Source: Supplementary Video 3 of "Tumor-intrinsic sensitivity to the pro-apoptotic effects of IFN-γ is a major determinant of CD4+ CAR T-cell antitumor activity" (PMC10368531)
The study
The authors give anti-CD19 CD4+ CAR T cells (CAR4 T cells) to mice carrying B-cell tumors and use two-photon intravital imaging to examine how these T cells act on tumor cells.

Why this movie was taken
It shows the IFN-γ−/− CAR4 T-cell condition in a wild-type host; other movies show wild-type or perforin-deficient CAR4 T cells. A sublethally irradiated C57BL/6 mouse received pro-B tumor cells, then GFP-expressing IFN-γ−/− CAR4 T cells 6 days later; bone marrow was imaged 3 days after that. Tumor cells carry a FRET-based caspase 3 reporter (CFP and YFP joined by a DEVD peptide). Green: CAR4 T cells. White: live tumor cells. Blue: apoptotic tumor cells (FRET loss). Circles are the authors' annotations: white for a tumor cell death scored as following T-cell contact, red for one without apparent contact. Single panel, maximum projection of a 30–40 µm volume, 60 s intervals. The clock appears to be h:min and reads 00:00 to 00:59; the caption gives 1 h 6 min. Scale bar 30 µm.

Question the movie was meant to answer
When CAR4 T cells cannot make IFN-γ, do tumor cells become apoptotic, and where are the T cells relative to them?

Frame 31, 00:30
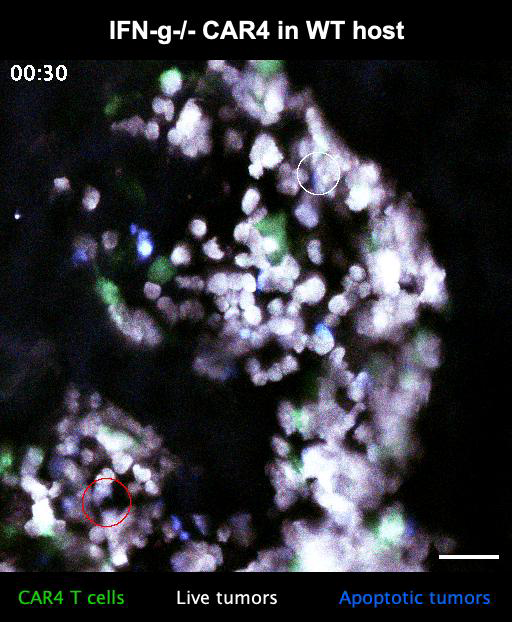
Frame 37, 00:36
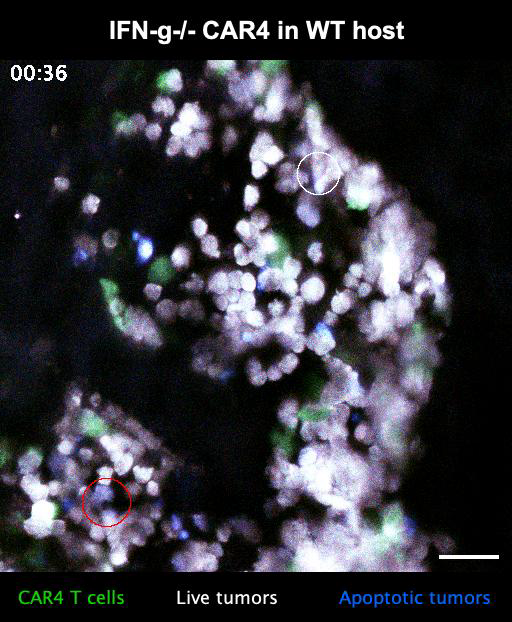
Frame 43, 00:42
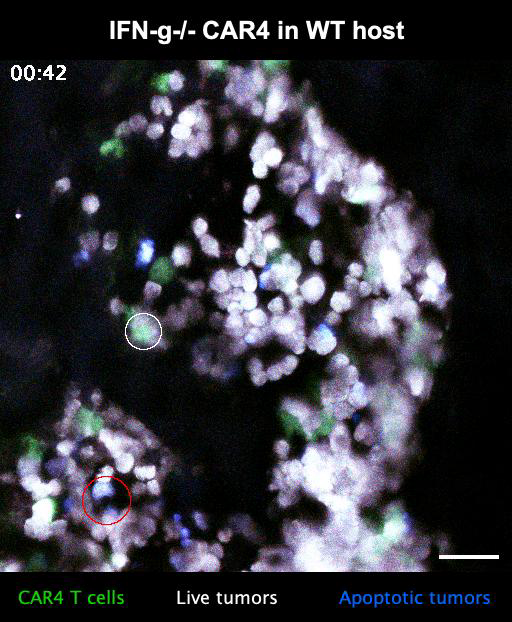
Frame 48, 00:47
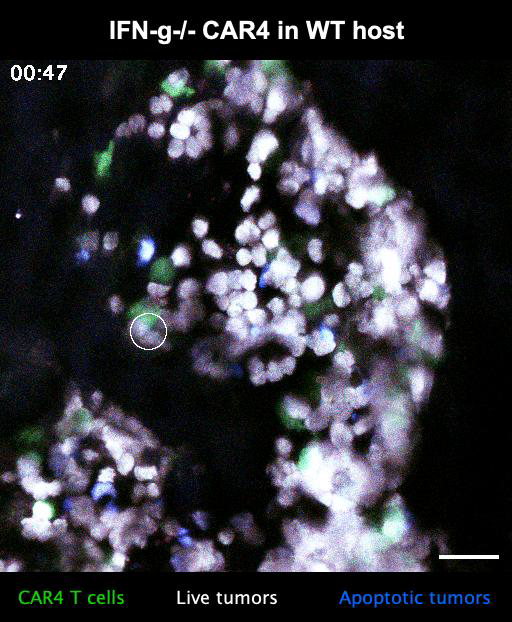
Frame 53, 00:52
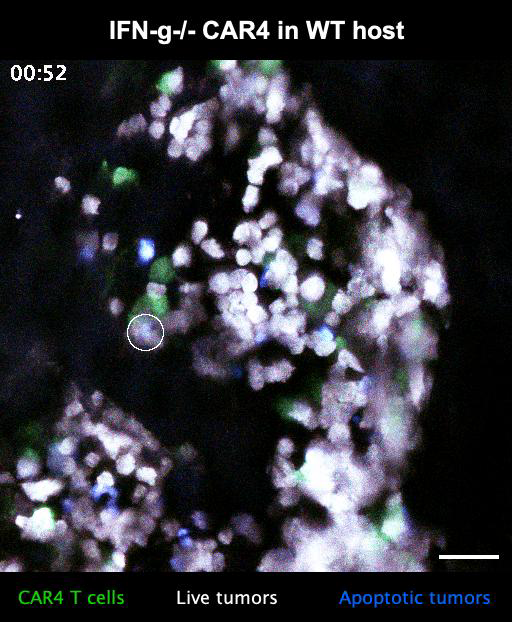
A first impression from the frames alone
The tumor cell scored as an indirect death changes from a patch to a ring or crescent around a dark, cell-sized space. Seen: FRET loss starts as a faint tint at about frame 30 and is clear by frame 43. From about frame 48 to 60 the FRET-negative material lies as an arc or ring around a dark rounded gap. Established: bone marrow macrophages are unlabelled here and clear apoptotic cells, and EYFP-type proteins are more acid-sensitive than CFP. Inference: an unlabelled phagocyte may be holding or engulfing the dying cell. If so, phagosomal acidity could deepen the apparent FRET loss, and a host cell rather than a diffusible T-cell factor would be the visible partner of this contact-free death. Fragments arranged around an ordinary gap remain possible.

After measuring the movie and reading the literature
Dying tumor cell forms crescent around dark gap
One tumor cell that died with no visible T-cell contact ended as a C-shaped arc around a dark gap about 6 to 7 micrometres wide, and the movie cannot tell whether that gap is empty space, part of the dying cell, or an unlabelled host cell.

Three tests would settle what the dark gap is: a host-cell label, single z-slices and raw CFP and YFP. None is available. The shape is real, in one cell; its cause is untested.

In marrow treated with CAR4 T cells that cannot make IFN-γ, one tumor cell dies with no T cell seen near it. The first reader saw it end as a ring around a dark space and asked whether an unlabelled macrophage was the hidden partner.

FRET loss starts at frames 30-31 and spreads until about frame 50. At first two blue bodies lie either side of a dark space. A thin blue limb appears on the right from frame 47 and joins them by frame 50, while the upper body hollows. Blue wall covers at most three quarters of the directions around a gap 5.5-7.5 µm wide, and the score varies between 0.42 and 0.75 from frame 48 on. It is a C. In 11 of 11 sampled frames the nearest detected GFP signal is at least 22 µm away, so the authors' scoring agrees with the movie.

A dark pocket opens beside the cell at frames 18-22, while it is still white. This suggests the cell was bending along a space before caspase activity showed. However, the tracked centre jumps at frames 28-32, so I cannot show that this pocket is the final gap, and a moving unlabelled cell could have opened it. Simple engulfment would put tumor reporter inside the dark object, and here it lies outside. Ordinary blebbing or break-up remains the likeliest reading, at about 60%.

Acid quenching is not needed early: blue rises while red falls or rises less. Late on both fall and the ratio deepens, which a stretched, partly saturated display cannot resolve.

No equal ring appears in 3 of 3 independent movies. Of four indirect examples in Figs 3a and 5a, one bends into a U before turning blue and three stay compact.

A side finding is firmer. Video 1's 'indirect killing' example is this same cell, cropped from the IFN-γ−/− movie (4 of 4 frames, r at least 0.996); its legend names no genotype. The paper counts some such deaths without T-cell IFN-γ, so this is no contradiction, but the example cannot illustrate killing by T-cell IFN-γ.

The nearest opened work, PMC5048169, images labelled Kupffer cells engulfing B cells; what is left as new is the description of one unexplained crescent.

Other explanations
1. Unlabelled host cell (macrophage or other) touching, wrapped by or engulfing the dying cell, about 22%. For: marrow macrophages clear apoptotic cells (established) and are unlabelled here; the pocket opens 8-12 minutes before FRET loss. Against: the geometry is the reverse of simple engulfment, with reporter outside and dark inside; 5.5-7.5 µm is small for a whole macrophage, though phagosomes around its nucleus could look like this. Untested: a dark gap in a 30-40 µm maximum projection shows only that no reporter lies at any depth.
2. Reporter-excluding vacuole, watery bleb or nucleus of the dying cell, about 10%. For: the dark area enters the former cell body as it hollows, and the early pocket may be a different one. Against: a pocket was outside the cell at frames 20-27.
3. Fragments or two dying cells at different depths merged by projection, about 8%. For: two separate blue bodies until frame 48. Slices (5 µm steps) are not available to exclude it.
Acid quenching as the source of the blue shift: not supported early, untested late. Frame 28 to 46: upper body blue 204 to 230, red 167 to 155; lower body blue 136 to 216, red 119 to 142, where a live neighbour may contribute. Region sums, frame 30 to 52: blue 117 to 165, red 109 to 120; then frame 52 to 60 both fall, to 139 and 100. Blue/red in the blue mask keeps rising, 1.31 to 1.96. The late fall and rising ratio could include acid quenching, motion or bleaching; the display is contrast-stretched and partly saturated.

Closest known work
Nearest opened: PMC5048169 (passages): the same laboratory images B cells engulfed by Kupffer cells. Same: two-photon imaging of B-lineage cells and phagocytes in living mice. Different: liver, anti-CD20-driven, and phagocytes labelled with F4/80, the label missing here.
PMC10368531 (source, opened in part): same cell and ring visible in Videos 1 and 3; not described in the passages read.
Abstract openings only, not opened: PMC5617392 (macrophages engulf live malignant B cells with anti-CD47); PMC13193709 (CD169+ macrophages ingest live melanoma cells); PMC7681101 (intravital caspase-3 FRET under CTL attack in liver).
Left as new: only the description of one FRET-negative crescent around a dark gap in a contact-free death. Six title-and-abstract searches found none, which is weak evidence of absence.

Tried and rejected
Drift, repeated frames and annotation pixels as causes: rejected (the ring is clearest after the circle disappears at frame 47). GFP T cell in the gap: none detected within about 22 µm.
Crescent detector (object-frames, every fourth frame): Video 3, 1 of 182 over threshold, which is this cell at frame 57 (0.20); at frames 49 and 53 it scored only 0.09 and 0.14. Video 2, 0 of 182; Video 4, 2 of 208; Video 5, 1 of 241, scores 0.15-0.17. By eye those are fragments or a compact cell beside another cell. Another Video 4 blue cell lies beside a round dark hole without surrounding it. One Video 2 indirect death stays compact.
Not measured: how often surviving tumor cells have a similar pocket beside them.
Script failures: scale bar misread or failed; a check is used. Video 1's direct example gave no match in the opened movies (best r 0.57), although by eye it resembles the IFN-γ−/− direct row of Fig. 3a.

